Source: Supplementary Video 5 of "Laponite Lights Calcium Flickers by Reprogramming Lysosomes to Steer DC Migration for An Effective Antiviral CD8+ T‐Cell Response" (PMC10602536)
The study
The authors treat cultured dendritic cells (apparently mouse) with Laponite, a disc-shaped synthetic silicate clay nanoparticle that the cells take up, and test how it affects their maturation, migration and ability to activate T cells, with a view to using it as an adjuvant for dendritic cell vaccines.

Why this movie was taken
It is one of a set of four live recordings of cytosolic calcium (buffer HBSS only; Laponite; thapsigargin plus Laponite; BAPTA-AM plus Laponite). This is the BAPTA-AM plus Laponite condition; BAPTA-AM (10 µM) is a calcium chelator that acts in the cytosol. Green is Fluo-4AM, a cytosolic calcium indicator that is brighter when calcium rises. The medium was calcium-free. The text says cells were imaged every 320 ms, at about 10 min after Laponite addition. The file is a single small panel of 414 frames, with no clock or scale bar visible in the first and last frames; the playback timing and scale are not stated.

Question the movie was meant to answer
How does the cytosolic calcium signal behave over time in a dendritic cell given both BAPTA-AM and Laponite?

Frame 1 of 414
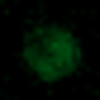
A single dendritic cell is sitting at low cytosolic calcium about ten minutes after meeting Laponite, with BAPTA in its cytosol to bind calcium ions as they appear. Dendritic cells normally hold resting cytosolic calcium near 100 nM: SERCA pumps load it into the endoplasmic reticulum, plasma membrane pumps expel it, and IP3 receptors release it in brief pulses that can feed into maturation and migration. Because the medium is calcium-free, any sizeable rise here should come mainly from internal stores, such as the reticulum, mitochondria or the acidic compartments that may receive the ingested clay. The experiment asks whether a Laponite-driven signal survives when the cytosolic ion itself is buffered; BAPTA does not stop stores from opening, but it should shrink and shorten what reaches Fluo-4.

Fluo-4 is faint throughout the rounded cell, but faintness alone says little about buffering: the companion cells in plain buffer, or in Laponite between spikes, show a similar level, if the recordings share one brightness scale. The signal is stronger along one side and the lower margin, around a dimmer interior area that is possibly a nucleus or vacuole. A slightly brighter spot near the centre is within the grain of the image.

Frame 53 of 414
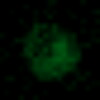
The dendritic cell holds its cytosolic calcium flat and low over this stretch, about 17 s if each frame is one 320 ms acquisition. Fluo-4 stays faint with no cell-wide rise or travelling wave, and small changes come and go like noise. Stores may be quiet, or they may be leaking calcium that BAPTA captures before the dye can report it; this recording alone cannot tell these apart. A steady baseline also suggests that calcium release and pumping are roughly balanced.

The lasting feature is spatial: taken over the whole stretch, the cell holds one smooth, round, dim compartment about four-tenths of its own width, set off-centre, with a thin rim of cytoplasm outside it and a bright crescent of cytoplasm on its inner side. That stability points to a compartment rather than a calcium gradient, which diffusion would probably level within seconds. The compartment is probably the nucleus: in the companion Laponite-only cell a similar dim side brightens about fivefold at each calcium spike, against about twofold on the bright side, as a dye-filled nucleus could and a dye-free vacuole could not. The brighter cytoplasm may also hold dye trapped in organelles. Next to the dim compartment the cell edge carries a low, blunt bulge reaching slightly beyond the round outline. The central spot noted earlier does not persist in place, making a fixed dye-filled organelle less likely than noise.

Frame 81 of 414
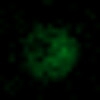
The dendritic cell keeps its cytosolic calcium low for about another 9 s, with no Fluo-4 rise that spreads, builds or outlasts the flicker between frames. BAPTA binds calcium quickly and somewhat more tightly than Fluo-4, so it probably takes up small releases near the channel mouth and weakens the feedback by which calcium from one IP3 receptor opens its neighbours. That would keep local openings from joining into a wave, although quiet stores would look the same. In other immune cells, calcium spikes can be tens of seconds apart, so the roughly 26 s seen so far cannot rule out a slow rhythm.

The same side of the cell stays brighter, and the brighter patch within it at this moment is no stronger than earlier fluctuations, so it is not evidence of a calcium puff. The small dark gaps change place from frame to frame, so they cannot be identified as individual vacuoles; only the broad dim region is stable.

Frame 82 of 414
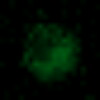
The dendritic cell shows no calcium event across this single step, about 0.3 s. Fluo-4 stays in the same low range, and the small bright point seen a frame ago gives way to a broader, smoother patch on the same side that is no brighter than before. A real puff from clustered IP3 receptors can rise and fade within a few hundred milliseconds, and calcium carried on mobile BAPTA or dye could probably cross several micrometres in that time, so one faint spot spreading out would not be impossible. But the whole cell's texture is redrawn at once, with no front moving outward from the spot, which fits noise and video compression better than release.

The dim region now looks like one continuous area bordered by brighter cytoplasm, which keeps a large dye-poor compartment or a thinner part of the cell plausible. It does not settle whether that is nucleus or vacuole.

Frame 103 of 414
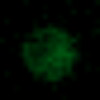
The dendritic cell still holds cytosolic calcium low and steady over roughly another 7 s, with Fluo-4 neither climbing nor fading beyond its flicker. A buffer such as BAPTA mainly blunts changes in calcium, while the lasting resting level is set by leak from stores against pumping. The lack of upward drift therefore suggests that any leak is slow enough for BAPTA and the pumps to handle. The calcium-free medium probably helps: if stores did empty, STIM proteins could still open Orai channels in the plasma membrane, but almost no calcium would be there to enter and sustain a signal.

The cell's layout does not change either. Over this stretch the bright side, the lower cytoplasm and the dim compartment each keep the Fluo-4 level they had before, so the less distinct lower margin at this moment is flicker. The thin band of cytoplasm bordering the dim region is present on average too, which supports a single bounded compartment, probably the nucleus.

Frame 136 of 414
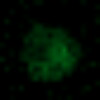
The dendritic cell keeps its cytosolic calcium low for about another 11 s, bringing the quiet stretch to roughly 43 s. Fluo-4 gives no cell-wide rise. Single bright points appear on the strong side, one about 6 s into this interval and one at the end, but each lasts one frame with no build-up before it, so they cannot be called release. BAPTA-AM is cut by esterases and trapped inside cells, often reaching far higher concentrations than were added outside. The chelator is therefore probably not close to saturated; if a continuing store leak were filling it, free calcium should start to creep upward, and it does not. Little store release at this stage would look the same.

The bright side and the round dim compartment both persist, rimmed by cytoplasm, while the finer texture is new in every frame. The one slow change is at the cell edge: the low bulge beside the dim compartment sinks back toward the round outline and dims to about half of its early signal. Such a slow retreat could be a ruffle or bleb being withdrawn, though without a membrane marker it could also be the cell tilting slightly.

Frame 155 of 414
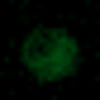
The dendritic cell remains calcium-quiet for another 6 s or so, about 49 s in all. Fluo-4 looks slightly weaker and more even on the strong side at the end, but that side varies as much between neighbouring moments, so this is not the decay of a calcium transient. With no rise before it, there is also no sign of a release that BAPTA then cleared. In the companion Laponite-only cell a spike fills the whole cytosol, raises Fluo-4 about threefold and lasts about 2.4 s at half height, so nothing like it could have been overlooked here.

The compact bright area stays in one place; only its grain changes from frame to frame. A bright nucleus is worth considering, because Fluo-4 enters nuclei and in many cells they look brighter than cytoplasm crowded with dye-excluding organelles. Here, however, it is the dim compartment that is round and smooth-edged, while the bright area fills the space beside it like a crescent, so the nucleus is more probably the dim part and the bright area is thicker or organelle-rich cytoplasm with trapped dye. Without a nuclear or clay marker this stays a guess, and neither reading requires a calcium gradient.

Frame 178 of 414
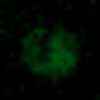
The dendritic cell stays calcium-quiet for about another 7 s, near 57 s in total, with no Fluo-4 rise that spreads through the cytosol or lasts. A patch on the strong side brightens slightly early in this interval and is gone about a second later. It is no larger than the usual flicker and has no front, so it is weak evidence for a store release that BAPTA cut short.

Fluo-4 is still held in the cell, only 2 to 3% below its starting level, which suggests that the plasma membrane is intact and that esterases have trapped the dye. BAPTA-AM is trapped by the same chemistry, so the chelator is probably in place too. The two esters may compete for those esterases, but the resting signal is no weaker than in the companion cells without BAPTA, so a gross loss of dye loading is unlikely.

The bright crescent and the round dim compartment, probably the nucleus, persist. Most faint projections at the cell edge last only a frame, but a small bulge, slightly off the place of the earlier one, recurs through this stretch. It is too low and short to be called a dendrite; a small ruffle or bleb is possible.

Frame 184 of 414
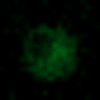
The dendritic cell shows no calcium event over these roughly 2 s, about 59 s into the recording. Fluo-4 shifts within the bright side from frame to frame, but no patch grows, spreads or outlasts the flicker. This does not exclude very brief release: in other cells loaded with the slow chelator EGTA, IP3-receptor puffs last only about 25 to 30 ms at half height (PMC9996433, PMC9971896), and fast BAPTA should confine free calcium even closer to the channel. At one image every 320 ms such openings would probably be averaged away, so the quiet record mainly argues against signals large or long enough to fill the cytosol.

The dim region at times looks like one rounded area enclosed by a thin rim of cytoplasm, and that is also how it looks when neighbouring frames are taken together; its apparent breaking up in single frames is noise. One large compartment, probably the nucleus, fits better than a cluster of separate vesicles.

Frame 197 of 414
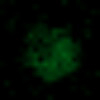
The dendritic cell stays calcium-quiet for another 4 s or so, about 63 s in total, and Fluo-4 shows no rise that spreads or lasts. The companion dendritic cell given Laponite alone fires cell-wide spikes about 12 to 31 s apart. If this cell kept that rhythm, at least two spikes should have fallen within this record. A regular oscillation large enough to escape BAPTA is therefore becoming less likely, though slower or irregular release is still possible.

The bright area briefly looks compact and evenly filled, then blends back into the surrounding cytoplasm without getting stronger overall, so this is not a local release. It lies where it always has, which suits thicker or organelle-rich cytoplasm beside the nucleus. The dim side shows several small gaps at this moment, but they are redrawn in each frame, so they cannot be counted as vesicles or Laponite-filled endosomes and do not weaken the case for a single round compartment.

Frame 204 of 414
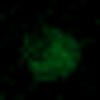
The dendritic cell remains calcium-quiet for roughly another 2 s, about 65 s in total, as Fluo-4 brightens and fades in small patches on the strong side without spreading or building up. A flat cytosolic signal matters downstream: in many immune cells, calmodulin and calcineurin need raised calcium, often sustained or repeated, to drive NFAT into the nucleus. If this cell stays as it is here, Laponite probably has little calcium signal with which to engage that route, although nothing in this recording reports those proteins and signalling confined close to a channel could go unseen.

The dark gaps on the dim side merge, split and vanish within one or two frames, too erratically for real vesicles to be followed. Only the broad, rounded dim compartment beside the brighter cytoplasm persists, which fits one nucleus better than crowded vesicles.

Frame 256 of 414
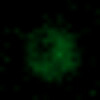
The dendritic cell stays calcium-quiet for about another 17 s, roughly 82 s in all, with no Fluo-4 rise that spreads or builds. Slower rhythms, with intervals near a minute, now also look less likely, at least at an amplitude BAPTA would let through. Partly empty stores could also explain the quiet: in calcium-free medium, plasma membrane pumps export leaked calcium that cannot be replaced, so about ten minutes or more may have left less to release. Depletion alone is a weak explanation, though, if the companion Laponite-only cell was in the same medium, because it keeps spiking.

A faint bright point appears at nearly the same place on the strong side twice, about 3 s apart, and the current one lies closer to the cell centre. IP3-receptor puffs tend to recur at fixed clusters, so the first pair deserves notice, but neither exceeds the usual flicker, and noise peaks are expected where baseline signal is highest. The dim compartment keeps its rounded border against the bright side when the stretch is taken together; its sharpening and blurring between single frames is noise. The small bulge at the neighbouring cell edge has now nearly sunk into the outline.

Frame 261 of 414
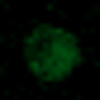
The dendritic cell stays calcium-quiet over these 1.6 s, about 83 s in all. The faint point near the cell centre is gone by the next frame, leaving the strong side at its usual Fluo-4 level, so it gives no support for a recurring release site.

Small patches then show at the lower margin, one of them in nearly the same place in the last two frames. In other cells, IP3 receptors that readily release calcium often sit in reticulum close to the plasma membrane, so a short-lived signal there would be plausible, whereas entry through the membrane is unlikely in calcium-free medium. But the patch matches the usual flicker and nothing spreads inward, and a thicker fold of cell edge holding more dye would look the same. If release did occur there, BAPTA probably kept it from recruiting neighbouring channels. The dim region still lies beside the bright side, its identity unresolved.

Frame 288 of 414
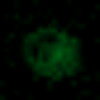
The dendritic cell stays calcium-quiet for nearly 9 s more, about 92 s in all. The patch at the lower margin has gone within about a second and does not return at the same place, so my suggestion of a release site near the membrane loses support. Fluo-4 peaks at different points within the strong side, and briefly in the lower cytoplasm, without spreading or raising the level of the whole cell.

The sustained faint signal also bears on how the cell handles its probes. Macrophages can pump trapped anionic dyes out through organic anion transporters, and dendritic cells may do the same to Fluo-4 and BAPTA. Fluo-4 is now about 5% below its starting level, a loss so gradual that slow dye export, bleaching or a slight fall in resting calcium could each explain it. No calcium rise from failing buffering appears. Any export is probably slow on this timescale.

The dim side shows separate dark gaps at this moment, different from those seconds earlier, but over the interval it remains one rounded compartment, probably the nucleus.

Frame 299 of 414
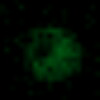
The dendritic cell stays calcium-quiet for about another 3.5 s, roughly 95 s in all, as Fluo-4 redistributes within the strong side without a rise that spreads or lasts. The brightest patch moves, smooths out and returns near its usual level, so nothing here shows stores releasing enough calcium to get past BAPTA.

The cell's layout is clear: the brighter area curves around the dim region like a crescent, with only a thin, weaker rim on the far side. Dendritic cells often have an off-centre nucleus, with Golgi and endosomes gathered beside it. The rounded dim compartment is probably that nucleus, and the crescent is probably thicker, organelle-rich cytoplasm, perhaps including vesicles carrying Laponite. The opposite reading, an indented dye-filled nucleus curved around dim cytoplasm, fits less well, because the dim part is the smooth, round one. The crescent's edges shift between single frames only as noise. Neither compartment is marked, so the identification stays probable rather than proven.

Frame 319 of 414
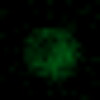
The dendritic cell stays calcium-quiet for about another 6 s, near 102 s in all. Fluo-4 shows a brighter point within the strong side, then others closer to the cell edge. These do not form a moving front: each appears separately, is about as strong as earlier flicker, and leaves the rest of the cytosol unchanged.

The cell keeps its rounded outline through this interval, with no lasting ruffle or protrusion visible at this resolution. In human macrophages and dendritic cells, constitutive macropinocytosis needs external calcium; in macrophages, where the calcium-sensing receptor detects it, loading BAPTA inside does not stop it (PMC4823870). Calcium-free medium, more than the chelator, may therefore slow this route of clay uptake as well as removing calcium entry. Less internalised Laponite could then contribute to the quiet alongside BAPTA, but uptake is not reported here.

The dim compartment looks shallower and broken by gaps in some of these frames, yet over the interval it and the crescent beside it are as distinct as before.

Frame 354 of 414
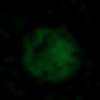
The dendritic cell stays calcium-quiet for about another 11 s, near 113 s in all. Fluo-4 forms a broader, smoother bright area along the strong side and lower cytoplasm partway through, then turns patchy again at its usual level, so no release spreads or lasts.

Acidic compartments are worth considering as a source, because Laponite in acid slowly gives up magnesium, lithium and silicic acid. That breakdown is estimated to take about 20 to 50 days (PMC10304651), so dissolved clay is unlikely to matter about ten minutes after addition, and neither BAPTA nor Fluo-4 would report it well, as both bind magnesium only weakly. In macrophages, crystalline silica can rupture lysosomes. Laponite is a different silicate, and the steady dye gives no sign of a large calcium leak from such damage, though BAPTA could hide a small one.

The crescent and the rounded dim compartment keep their places and their contrast, so the changes in their edges between frames are no real change in cell layout.

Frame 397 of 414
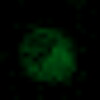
The dendritic cell stays calcium-quiet across its cytosol for another 14 s or so, about 127 s in all, with one local exception. About 122 s in, a compact spot near the border of the dim compartment, roughly an eighth of the cell's width, reaches about three times its surroundings in a single frame. It is the brightest point so far and well outside the flicker, but nothing is there 0.3 s before or after, it does not spread, and the rest of the cell does not follow. A brief store release held local by BAPTA would look like this; so would a dye-bright particle passing through the focal plane or a detector flash, and one frame cannot decide. Elsewhere Fluo-4 is brightest at different points along the strong side and lower cytoplasm, without the sequence of a wave.

Buffering is the simplest reason for the quiet, but BAPTA can also act independently of calcium: in other cells it inhibits the glycolytic regulator PFKFB3 (PMC10491774) and disrupts the cytoskeleton. Dendritic cells lean on glycolysis during activation, so such effects could change their response to Laponite. This recording argues against a large cytosolic signal under BAPTA, but cannot show how much Laponite-driven release the chelator removed. A late ionophore challenge would help test whether the dye can still respond.

The dim compartment keeps its place, and the whole cell shifts slightly, by a few per cent of its width.

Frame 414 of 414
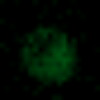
The dendritic cell ends the recording, about 132 s in all, still calcium-quiet, with no Fluo-4 rise in the last 5 s that spreads or lasts. A compact point appears in the lower cytoplasm beside the dim region, but it is absent about a second earlier and a second later, and neighbouring cytoplasm does not follow, so it is not evidence of store release. The flash seen about 122 s in does not recur. Fluo-4 ends about 7% below its starting level, after a slow, steady fall.

Fluo-4 binds calcium with a dissociation constant near 350 nM, well above typical resting levels, so small shifts around rest could sit within this flicker. The record therefore excludes large, lasting cytosolic signals better than small ones. BAPTA probably intercepts calcium after release, whereas thapsigargin empties the reticulum by blocking SERCA. In the companion recordings the Laponite-only cell spikes to about three times its resting Fluo-4, and the thapsigargin cell still spikes, to about 1.7 times. That contrast fits a signal that BAPTA abolishes and thapsigargin only weakens, but each condition is one cell.

The rounded dim compartment persists to the end, probably the nucleus.

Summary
Dendritic cells keep cytosolic calcium low by pumping it into the endoplasmic reticulum and out across the plasma membrane, and they signal by releasing it from stores. Here, calcium-free medium should largely remove entry from outside, and BAPTA should bind ions released inside, so Laponite could raise free calcium only if release outpaced both buffer and pumps. Over about 132 s (assuming 320 ms per frame), starting about ten minutes after Laponite, this cell showed no cell-wide rise. Fluo-4 stayed at its starting level apart from a slow fall of about 7%, with no wave or oscillation; the whole-cell signal never rose more than about 8% above that trend, and only for single frames. Small bright patches, such as those near 26, 43 and 82 s, vanished within a frame or a few, matched the usual flicker and did not spread. One compact flash at about 122 s was clearly brighter than the flicker, but it lasted one frame and stayed local. The cell kept one round, dim compartment, probably its nucleus, beside a brighter crescent of cytoplasm. A low bulge at the cell edge sank back, mostly within the first half.

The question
In this cell, given BAPTA-AM and Laponite, cytosolic calcium stays low and flat. The movie answers that clearly for large or sustained signals. The companion recordings show what could have been seen: the Laponite-only cell fires eight cell-wide spikes, about 12 to 31 s apart, each raising Fluo-4 about threefold for some 2.4 s; the cell given thapsigargin and Laponite fires six, to about 1.7 times rest; the buffer-only cell fires none and loses about a third of its signal. The BAPTA cell resembles the buffer cell in being silent. Its resting Fluo-4 is no fainter than in the others, if they share one brightness scale, so poor dye loading is an unlikely reason for the silence, and effective buffering is the simplest one. The movie answers only partly for small or brief release: a local patch doubling Fluo-4 for a second would have stood out, but one of 20 to 30% mostly would not. Quiet stores remain possible, and each condition is one cell, so many cells are needed before saying that BAPTA removed a Laponite signal.

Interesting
First, the dim compartment is round, smooth and fixed, about four-tenths of the cell's width, with a thin rim of cytoplasm outside it. In the Laponite-only cell the matching dim side brightens about fivefold at each spike, against about twofold on the bright side, so dye is present there. I am confident of the shape and fairly confident it is the nucleus; the crescent may be organelle-rich cytoplasm with trapped dye. Nuclear and organelle markers would test it.

Second, the bulge beside this compartment is clear for about the first 30 s, falls to half its signal, returns weakly near 55 s, and is almost gone by about 70 s. It may be a ruffle or bleb being withdrawn, or the cell settling. In macrophages constitutive macropinocytosis needs external calcium but survives BAPTA (PMC4823870), so if membrane activity and clay uptake are low, the calcium-free medium is the likelier cause. Membrane imaging and labelled clay, with and without external calcium, would help.

Third, the flash at about 122 s could be a brief store release confined by BAPTA, a bright particle or a detector event. My confidence that it is calcium is low. Faster imaging with a second, calcium-insensitive dye would separate these.

